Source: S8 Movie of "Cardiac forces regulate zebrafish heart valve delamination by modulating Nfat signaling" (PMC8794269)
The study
The authors image the atrioventricular (AV) valve, between atrium and ventricle, in live zebrafish embryos and ask how it takes shape and whether forces from heartbeat and blood flow matter. They concentrate on the superior AV valve.

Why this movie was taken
It shows a gata1-/- embryo at 80 hours postfertilization (hpf), to be compared with a control of the same age. gata1 mutants do not form red blood cells, which changes the forces of blood flow. Green: Kaede driven by fli1a, in endocardial cells (the heart's inner lining). Magenta: BODIPY TR Ceramide, a dye that counterstains blood plasma and cardiac jelly. Single panel, spinning disk, heart beating. By the paper's convention the ventricle is toward the left and the atrium toward the right. 80 frames at 100 frames per second; printed clock 0 to 790 ms. Scale bar 20 µm. The caption cites Fig 10A, but the text links this movie to S12A Fig.

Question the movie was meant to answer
In this mutant at 80 hpf, what do the valve tissue and the adjoining canal wall look like, and how do they move relative to each other during the heartbeat?

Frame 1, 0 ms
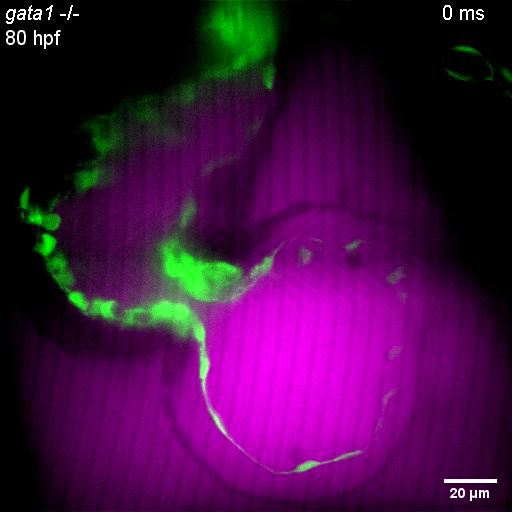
The atrium is full and the atrioventricular canal open by only about 4 µm, probably just before or between contractions; a single frame cannot give the phase. Fli1a-driven Kaede shows the atrial endocardium stretched into a thin sheet with cells bulging at intervals around a wide, plasma-filled lumen, whereas the ventricular endocardial cells look plump and closely packed. Outside the atrial lining, ceramide also fills a layer about 14–19 µm thick, probably cardiac jelly, bounded by muscle that shows as a thin unstained line. The lumen signal is smooth, without dark cell shadows, as expected without red cells.

Normally, atrial contraction pushes blood through the canal into the ventricle, and the valve then blocks backflow as the ventricle contracts. In zebrafish, endocardial cells first enter the matrix of the superior cushion and form a bilayer, which later splits to free a leaflet; wall shear stress in gata1 mutants is about 3–4 times lower than in controls at 65 hours (PMC13025464). The mutant therefore separates, imperfectly, flow forces from contraction.

Here, endocardial cells at the canal form a thick mass on one side, probably the superior valve, backed by dark canal muscle and facing a smaller thickening. The mass has a bright rim around a dimmer interior toward its atrial end and wall side, which could be deeper cells, a fold or a space. Whether it slides or swings independently of the wall is what the coming beats can test.

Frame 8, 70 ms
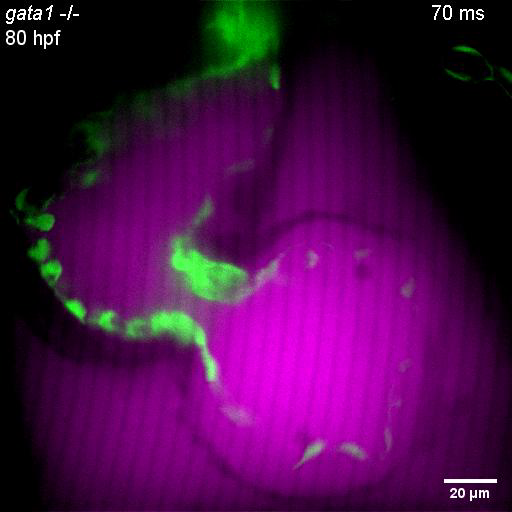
The atrium begins to contract and the ventricle begins to fill, so the start of the movie was the pause just before atrial systole. For about 50 ms the heart is nearly still. By 60–70 ms the atrial endocardium on the canal side and at the far floor draws inward by several micrometres, and its stretched sheet breaks up into shorter, separate cells, probably through recoil plus movement out of the plane. The unstained muscle line under the floor has hardly moved, so the jelly between them thickens and the lining leads the wall inward. The opposite atrial wall shifts outward, so part of this is displacement of the chamber. Ventricular endocardial cells move outward and spread apart as the ventricular ceramide signal brightens, consistent with plasma entering through the canal.

The two canal thickenings separate and the gap doubles to about 8 µm. The smaller thickening moves about 4 µm, whereas the body of the superior mass moves only about 2 µm toward the atrium and its ventricular end 3–4 µm. The ventricular lining attached there is drawn 6–7 µm, perhaps pulled by the canal muscle behind it, whose dark edge advances about 4 µm. The mass keeps its rim and dim interior as it moves, which favours a real structure over passing blur. It has not swung free of the wall.

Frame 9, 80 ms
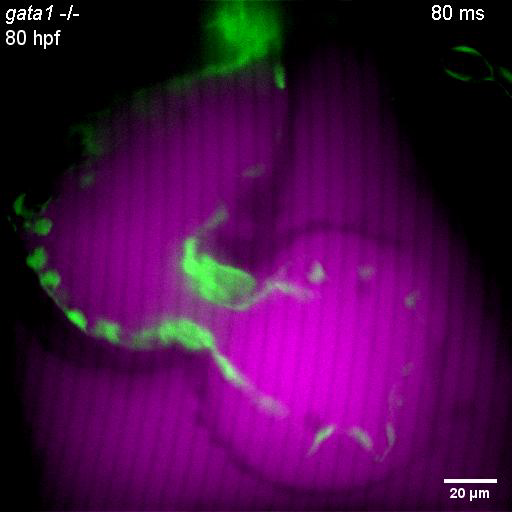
The atrium is now contracting faster. The endocardium on its canal side below the smaller thickening sweeps inward by about 10 µm in one frame, more than in the preceding steps, and the floor cells lift by about 6 µm. The muscle line under the floor rises only about 3 µm, so the jelly between muscle and lining thickens to about 20 µm. The lining bends into angular folds along the floor and beside the superior mass, probably because the shrinking muscle ring squeezes jelly inward and leaves the sheet with excess length. The far wall has barely moved inward, so contraction looks uneven in this plane.

Ventricular endocardial cells shift outward by up to about 3 µm, consistent with continued filling. The gap between the canal thickenings widens by a further 1–2 µm to about 10 µm. The smaller thickening and the ventricular end of the superior mass move about 4 µm and the body of the mass about 2–3 µm, while the dark canal muscle and the ventricular lining advance about 6 µm toward the atrium. The wall therefore begins to outrun the mass. The dim interior stays enclosed by a thin Kaede rim and is darker in ceramide than either the lumen or the atrial jelly, so deeper cells fit better than a pocket of plasma or matrix.

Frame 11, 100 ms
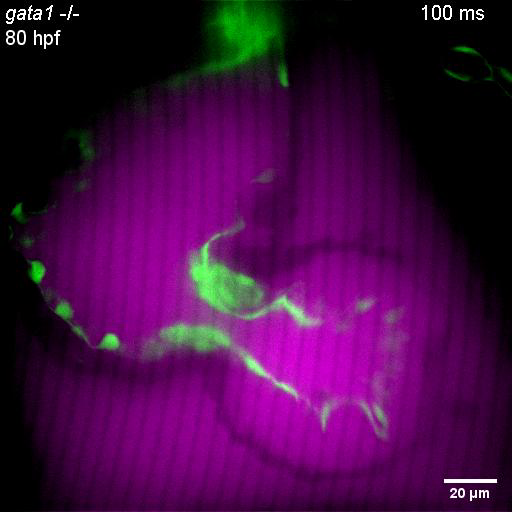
Atrial systole now involves the whole visible chamber, with the far wall moving inward by about 5 µm and roof cells descending by about 12 µm. The lining next to the canal straightens, while the floor and far corner crumple into sharper folds. The floor muscle has risen only about 10 µm since rest against about 20 µm for the lining, so the jelly layer is now about 24 µm thick. In other embryonic hearts, jelly acts as a passive filler that lets modest muscle shortening empty the lumen (PMC6463132). The atrial ceramide signal fades and the ventricular one brightens, consistent with plasma passing from one chamber to the other. Ventricular endocardial cells spread outward by another 3–5 µm, leaving thin sheet between cell bodies.

The canal is stretched along its length. The dark canal muscle advances about 7 µm and the ventricular lining about 8 µm toward the atrium, and the lining is drawn from a thick stub into a thin, curved strand ending on the tip of the superior mass. The body of the mass follows by only 3–4 µm, so muscle slides past it by several micrometres. The gap peaks at about 10 µm at 90 ms and starts to narrow by 100 ms, while the atrium is still contracting. The mass keeps its rounded shape and dim interior: it lags the wall, tethered at both ends, without swinging as a free flap.

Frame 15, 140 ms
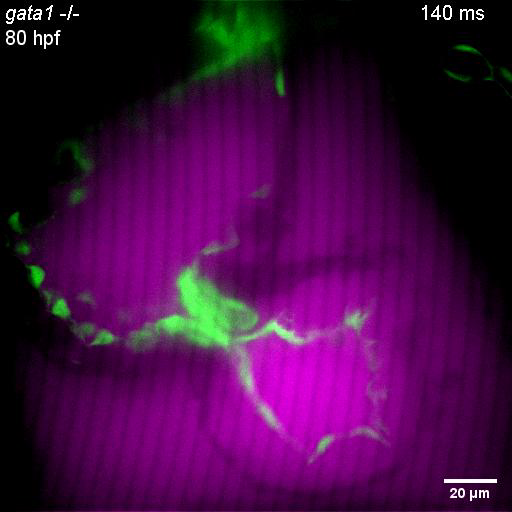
Atrial systole is ending and the canal closes. By 110 ms the gap has narrowed, and by 120 ms the superior mass meets the smaller thickening, where their Kaede signals merge by 140 ms, though a thin plasma film would not be resolved. Closure comes as the atrium reaches its narrowest. By 140 ms its floor has dropped about 15 µm as the thickened jelly flattens again, its far wall is edging outward and its ceramide signal brightens, so refilling has begun. Ventricular endocardial cells have barely moved inward, so contact comes before clear ventricular shortening. In other embryonic hearts, contraction of the canal muscle closes the cushions (PMC6463132); here, canal muscle or slowing inflow may start closure, with ventricular pressure then holding it.

The partners meet by converging: up to contact the smaller thickening rises about 4–5 µm and the superior mass comes about 3 µm. The mass then presses on by about 5 µm, pushing its partner back slightly. From 100 to 140 ms the neighbouring lining and the dark canal muscle travel about 7 µm in much the same direction, so this part of closure is shared with the wall. The mass deforms into an oblique band of two tiers, a bright luminal layer and a dimmer layer on the wall side, suggesting compression or tilting against its partner. The ventricular lining still runs into the tip of the luminal layer, and no plasma-filled cleft opens behind it.

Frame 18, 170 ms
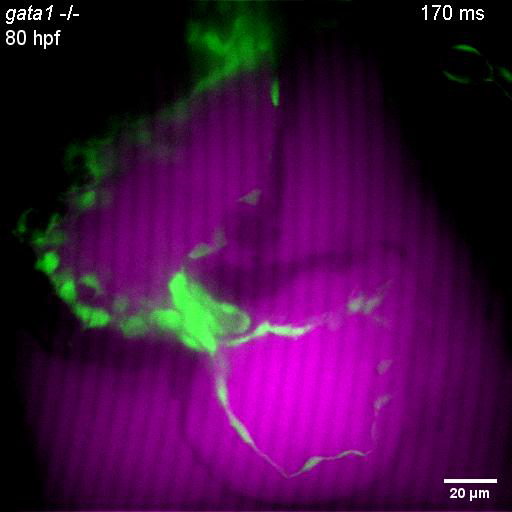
The ventricle is now in systole against a closed canal while the atrium refills. Ventricular endocardial cells move inward by about 7 µm, mostly between 150 and 170 ms, crowding into rounder bodies, with out-of-focus cells gathering along the roof, and the ventricular ceramide signal dims. The atrial lining does the reverse: its floor corner moves out by about 10 µm, its folds straighten, and ceramide-labelled plasma fills a wider lumen.

The canal thickenings stay in contact and shift together about 3–4 µm toward the ventricle, along with the linings at both ends. The shortening ventricle probably pulls the canal toward itself, which in other hearts helps draw blood into the atrium. The superior mass does not visibly bulge into the atrium, though leakage outside this plane cannot be excluded.

As the mass steepens slightly, two layers become clearer: bright cells pressed against the partner, and a dimmer layer behind them, on the wall side, ending in a rounded Kaede rim. This may be the cell bilayer from which a zebrafish leaflet splits (PMC13025464). A split leaflet would have a free ventricular end with ventricular plasma behind it during this phase. Here the ventricular lining instead runs unbroken onto the tip of the luminal layer, and the small notch behind that tip lies on the wall side of the lining.

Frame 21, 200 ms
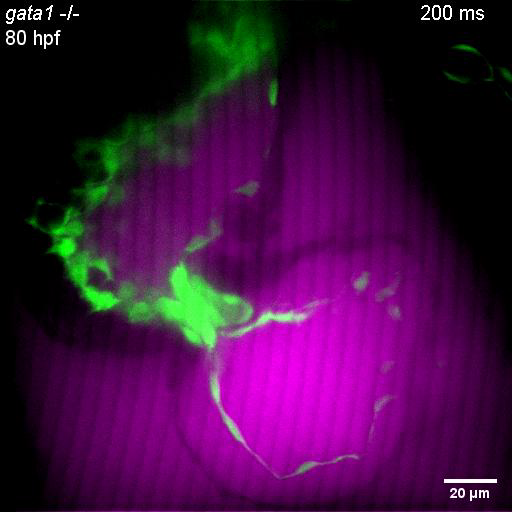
The ventricle is still ejecting against a closed canal, but its wall is slowing. Its outer endocardial cells move inward about 3 µm per frame until 190 ms, then about 2 µm, so end-systole is probably near. They bunch into angular bodies; an arch of Kaede around a dark core becomes clearer, perhaps endocardium covering a muscle ridge. The atrium keeps filling: its roof cells rise about 6 µm while the floor corner shifts only about 2–3 µm.

The two canal thickenings stay joined and move about 3 µm away from the atrial floor, along with neighbouring lining on both chamber sides and the dark canal muscle, which shifts about 4 µm, so the contracting ventricle still seems to carry the valve with the wall. The superior mass neither bulges into the atrium nor peels off. The ventricular lining remains joined to the tip of its bright luminal layer, so no free edge or plasma-filled space appears on the ventricular side. At the other end, the dim, rounded part lies on the wall side of the atrial lining, across a thin gap without bright plasma. That gap keeps much the same width and continues beneath the atrial lining, so it probably belongs to the jelly layer and is not an opening pocket.

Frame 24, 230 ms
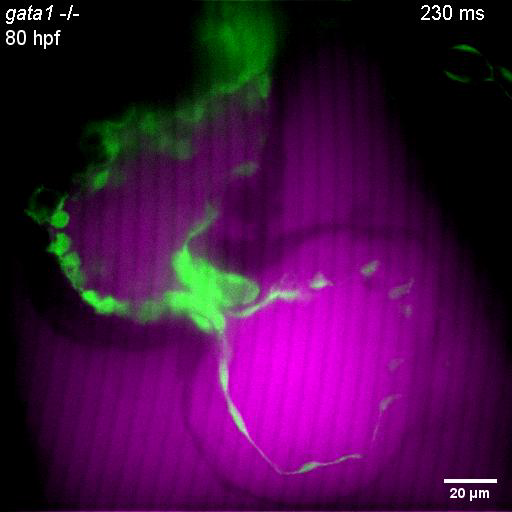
The ventricle is passing from systole into early relaxation while the canal stays closed. Its outer endocardial cells barely move until 210 ms, then shift outward by about 2 µm by 230 ms, and the arch around a dark core disappears by 220–230 ms. The lining becomes a smoother curve of separate rounded cells, probably because the wall unfolds as muscle tension falls, though the arch may also have left the plane.

The atrium is still gaining room: its roof lining rises about 6–8 µm while the floor corner hardly moves. The joined canal thickenings travel away from that floor, the superior mass by 5–7 µm and its partner by about 4 µm, mostly after 210 ms. The dark canal muscle shifts about 7 µm and the ventricular lining about 5–6 µm the same way. Mass and adjacent muscle therefore move together here, which looks like recoil or displacement of the whole canal rather than leaflet swing. The strand at the superior mass's ventricular end straightens and visibly tapers into it, suggesting tension. The dim interior and the narrow gap beneath it move along with little change, without a bright plasma pocket.

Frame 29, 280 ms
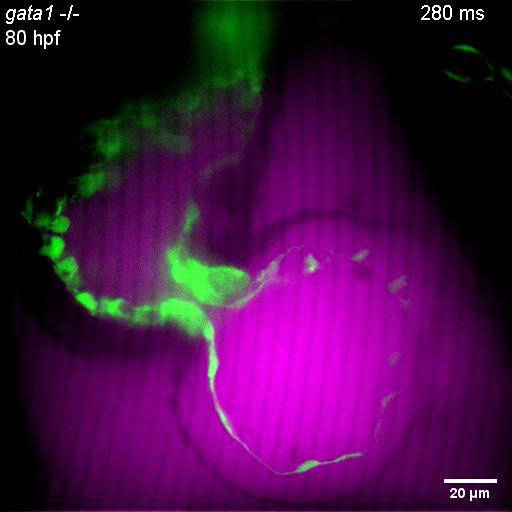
The canal begins to open as the ventricle relaxes and before the atrium contracts. The superior mass and the smaller thickening are still in contact at 250 ms, but by 260–270 ms they come apart, leaving a narrow gap of about 2–3 µm. Ventricular endocardial cells move outward only about 2 µm and spread along the floor, while the atrial roof still rises about 6–7 µm and its floor stays put. Falling ventricular pressure or relaxing canal muscle therefore probably opens the canal, allowing passive filling, although without red cells the flow direction cannot be seen.

Both partners contribute to opening. The smaller thickening moves about 4–5 µm toward the ventricle and away from the mass, while the body of the superior mass shifts only about 2–3 µm. The strand at its ventricular end swings about 7 µm toward the ventricle and the dark canal muscle about 5 µm, so the wall again travels further than the mass, here in the return direction. The dim interior remains enclosed by its Kaede rim, and the narrow gap on its atrial side does not widen or fill with bright plasma, so there is still no clear leaflet swing.

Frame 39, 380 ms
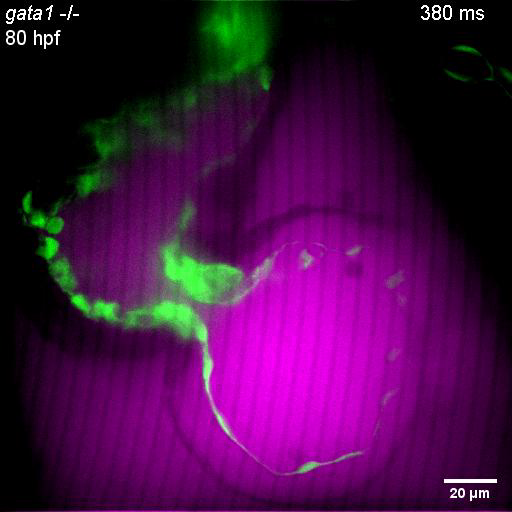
The heart is in late diastole, nearly at rest, with both chambers relaxed and the canal still narrowly open. Over 100 ms the ventricular endocardial cells drift outward by only about 2 µm. The canal and the atrial lining beside it move 1–2 µm the same way, while the atrial floor stays put. The atrium therefore gains a little width and is probably still filling from the veins; the ventricle's gain is uncertain, because much of its shift matches the canal's.

The next atrial contraction has not begun, more than 300 ms after the last one started, which puts the beat below about 190 per minute.

The superior mass moves about 1 µm toward the ventricle and the smaller thickening 1–2 µm, so the gap between them widens slightly, to about 4 µm. With little force acting, the mass keeps its shape, its Kaede-rimmed dim interior and its attachments. No plasma pocket opens on its wall side even at rest, so compression during closure is unlikely to be what hides one.

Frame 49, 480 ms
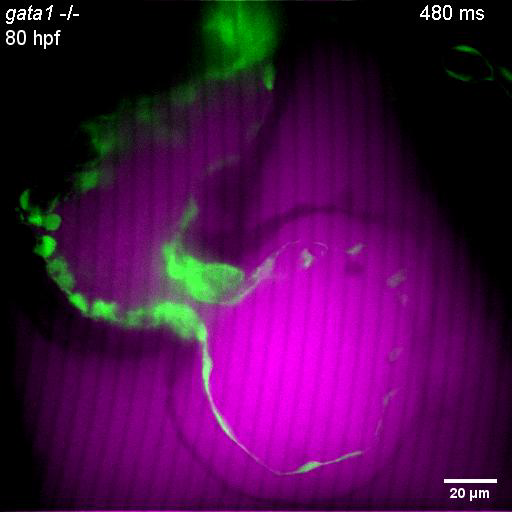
The heart is still in diastole, and the ventricle appears to be filling slowly through the narrowly open canal. Its outer endocardial cells drift outward by about 1 µm, while the lining on its atrial side, beyond the superior mass, shifts 1–2 µm the opposite way. The two sides now move apart, so the ventricle itself gains a little width, which was uncertain earlier. The atrial lining changes by less than about 1 µm, so the atrium is probably near full stretch, with venous inflow roughly replacing what passes on. The next atrial contraction has still not begun, putting this beat below about 145 per minute.

The canal's drift toward the ventricle has stopped. The superior mass, its Kaede-rimmed interior and the gap to its partner stay almost fixed while the ventricular lining at its end shifts slightly. Slow filling therefore does not visibly bend the mass or separate it from the wall.

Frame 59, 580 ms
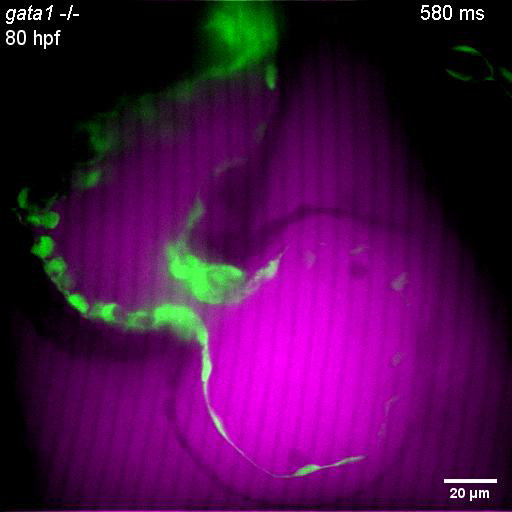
The heart is still in diastole, and both chambers are slowly stretching. The ventricular lining beyond the superior mass shifts about 2–3 µm toward the atrium while the outer cells drift about 1 µm the other way, and the ventricular ceramide signal creeps up, so the ventricle is probably still filling passively. The atrial floor sinks and the far-wall cells move outward by about 1–2 µm, so the atrium was not quite at full stretch at 480 ms, and venous inflow seems slightly to exceed what passes on. No inward atrial movement is visible more than 500 ms after the last contraction began, which puts this beat below about 120 per minute.

The canal opens by about another micrometre, to roughly 5 µm. The smaller thickening hardly moves, and the superior mass follows the adjoining lining by about 1 µm. The dim interior looks smaller and the gap toward the atrial lining blurrier, while part of the atrial roof lining fades, which suggests slow tissue drift through the plane. The mass shows no clear separation from the wall.

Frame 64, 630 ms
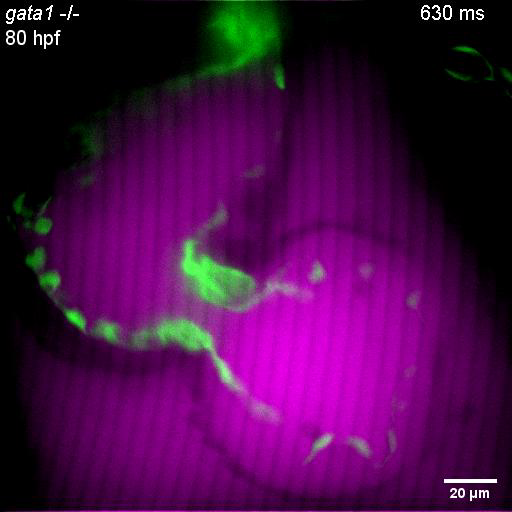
The second atrial contraction begins, ending the long diastole. Little moves until 610 ms; by 620 ms the atrial lining beside the smaller thickening and along the floor draws inward, and its thin sheet breaks into shorter cells as the muscle shortens beneath it. The onset falls about 550 ms after the first, giving roughly 110 beats per minute for this cycle, slow for this age and possibly reflecting anaesthetic, temperature or the mutant's condition.

By 630 ms the floor has lifted about 10 µm while the muscle line under it has hardly risen, so the jelly thickens again and the lining leads. The far wall moves outward, so the chamber is again partly displaced. Ventricular endocardial cells move outward about 5–6 µm, consistent with active filling.

The canal opens from about 5 to 10 µm. The smaller thickening moves about 6–7 µm, the ventricular end of the superior mass about 5 µm and its body only 2–3 µm. The ventricular lining attached to the mass travels further, about 8–9 µm, and the dark canal muscle about 7 µm toward the atrium, while the atrial-side strand buckles. The mass keeps its rimmed, dim interior, and no bright plasma pocket appears behind it. As in the first beat, it is tugged through its attachments and lags the muscle, without swinging free.

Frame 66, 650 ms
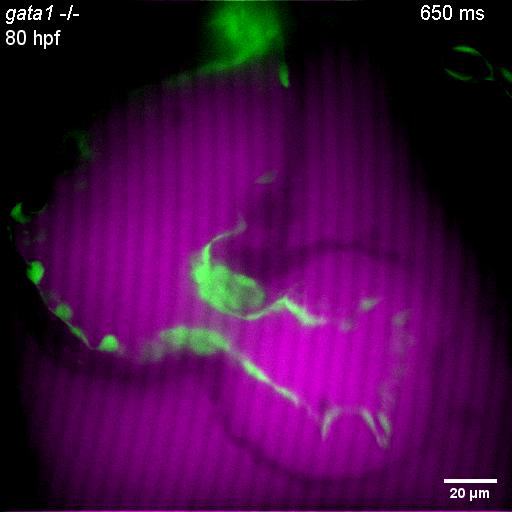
Atrial systole has spread to the whole visible chamber, about 550 ms after the same stage of the first beat. The roof cells descend about 12 µm, the far wall now moves inward by about 4–5 µm, and the floor lifts a further 10 µm. The floor muscle rises about 7 µm, so the jelly layer again thickens to about 24 µm and the lining closes down further than the muscle does. The floor and far corner fold sharply, while the lining beside the smaller thickening straightens. The atrial ceramide signal dims, consistent with less plasma in this plane as the chamber empties. Ventricular endocardial cells shift about 5 µm outward and the sheet between them stretches, consistent with filling.

The superior mass moves about 4 µm, its ventricular end 6–7 µm, and its partner about 4–5 µm, all toward the atrium. The gap reaches about 10 µm at 640 ms and then starts to narrow. The canal muscle advances about 7 µm and the ventricular strand about 8 µm and thins, probably under tension, while the atrial strand kinks more sharply. The mass becomes more compact but keeps its dim interior, without a bright plasma pocket. Wall-driven tugging with lag of the mass therefore recurs from beat to beat, still without a free leaflet swing.

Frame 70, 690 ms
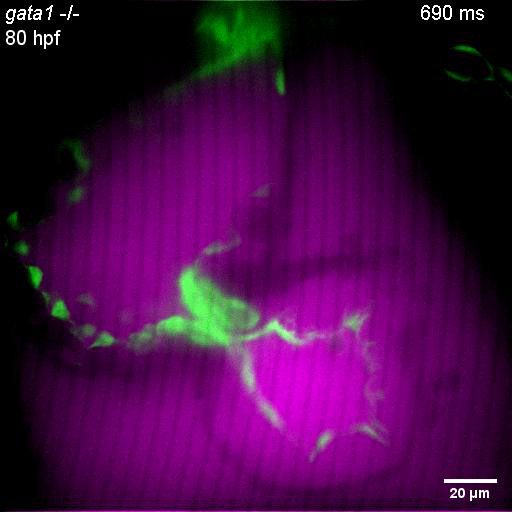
Atrial systole ends and the canal closes again, about 550 ms after the same step in the first beat. The superior mass and smaller thickening touch by 670 ms, just as the atrium reaches its narrowest, and their Kaede signals merge by 680–690 ms. The atrial floor then drops about 15 µm in 20 ms, the lumen brightens with ceramide-labelled plasma and the jelly layer begins to thin, so refilling has begun. Ventricular endocardial cells have barely moved inward but sit rounder and closer together, suggesting early ventricular contraction. Closure thus again precedes marked ventricular shortening, leaving canal muscle or slowing inflow as possible starters.

The partners again converge: up to contact the smaller thickening rises about 4 µm and the superior mass comes about 2 µm. The mass then presses on by 4–5 µm, deforming into an oblique band of a bright luminal and a dimmer wall-side layer. From 650 to 690 ms the atrial strand travels about 9 µm with it, the ventricular strand about 5 µm and the canal muscle about 6 µm. Its dim interior persists, with no plasma-filled cleft behind it, so wall-linked closure repeats without clear leaflet swing.

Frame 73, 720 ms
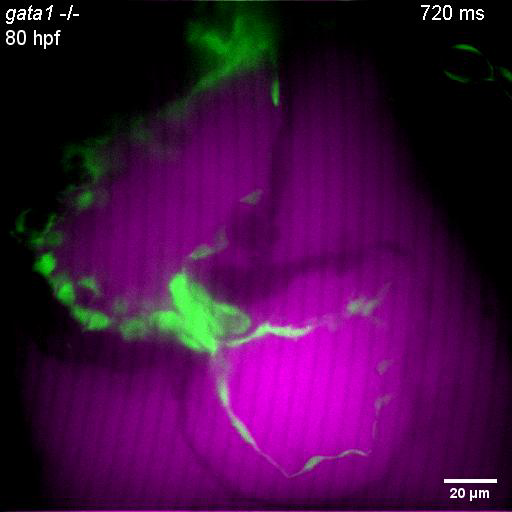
The ventricle enters systole against a closed canal while the atrium refills, again about 550 ms after the same stage of the first beat. Atrial relaxation leads: its floor corner moves out by roughly 10 µm, with the largest step by 700 ms, and the folded lining straightens around a wider lumen of brighter plasma. Ventricular endocardial cells barely move at first, then accelerate inward to about 6–7 µm in total, crowding into rounder bodies as the ventricular ceramide signal dims, consistent with ejection.

The superior mass and its partner remain in contact and shift together by about 3–4 µm, the mass's ends no more than its partner by a resolvable amount. The lining at the ventricular end travels about 5 µm and the canal muscle only 2–3 µm, suggesting that the shortening ventricle again pulls the canal as a unit. The dim interior regains a clear rounded rim behind the bright luminal layer, and the ventricular lining still ends on the tip of that layer, leaving no free edge. The narrow gap between the rim and the atrial lining sharpens but stays dimmer than plasma, so no pocket is evident, and the mass does not bulge into the atrium.

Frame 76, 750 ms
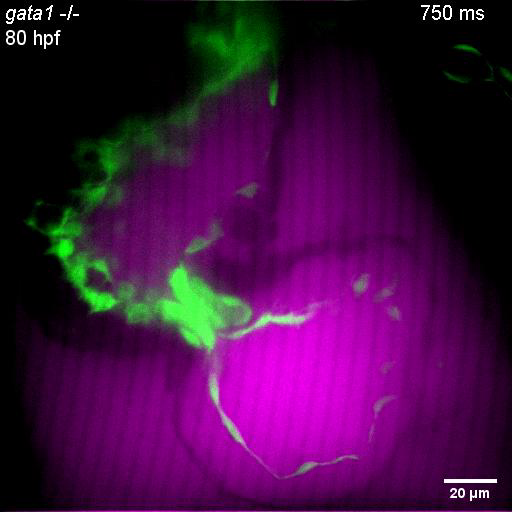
The ventricle is ejecting against the closed canal and approaching end-systole, while the atrium continues to refill. Ventricular endocardial cells on the outer wall move inward by about 3 µm per frame, roughly 9 µm in all, and slow to 2–2.5 µm in the last frame, much as at this stage of the first beat. They become angular and crowded, and the Kaede arch around a dark core returns, so this is a reproducible fold, perhaps over a muscle ridge. The atrial roof rises about 6 µm, while the floor corner and canal-side lining shift about 2–4 µm outward.

The superior mass and its partner stay joined and move only about 2–4 µm away from the atrial floor, the mass's rounded atrial part most. The linings attached at both chamber ends and the dark canal muscle shift a similar distance, again fitting traction on the whole canal by the shortening ventricle. The Kaede-rimmed interior persists, the ventricular lining stays joined to the luminal tip and the narrow gap beside the atrial lining stays dimmer than plasma. Even near peak ventricular contraction the mass shows no bulge into the atrium or plasma-filled separation from the wall.

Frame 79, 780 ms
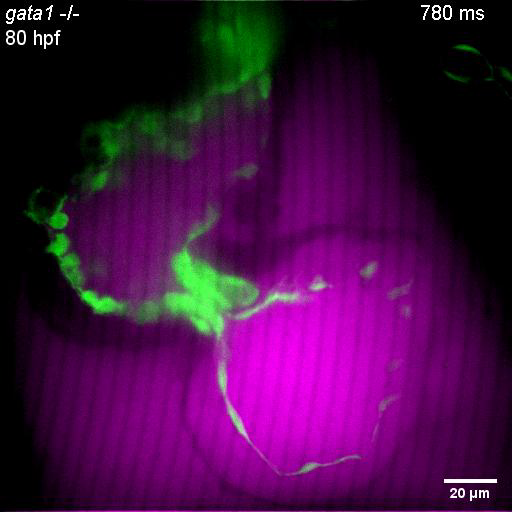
The ventricle passes from systole into early relaxation with the canal still closed, again about 550 ms after this stage of the first beat. Outer ventricular endocardial cells stop moving inward and by 780 ms have shifted outward by about 2 µm. The Kaede arch around a dark core shrinks by 770 ms and is gone by 780 ms, leaving a smooth chain of rounded cells. Its return and loss at the same phase suggest that the wall folds in systole and unfolds as muscle tension falls, although motion through the plane could contribute. The atrium still gains room: its roof rises about 6–8 µm while its floor barely shifts.

The superior mass moves about 5–7 µm away from the atrial floor and its joined partner about 4 µm, with the mass's rounded atrial end leading. The dark canal muscle behind the mass travels about 6–7 µm the same way, and the ventricular strand straightens and tapers into the mass, probably under tension. The Kaede-rimmed interior persists and the narrow gap beside the atrial lining stays dimmer than plasma. At this phase of both beats the mass moves with the muscle, without a clear leaflet swing.

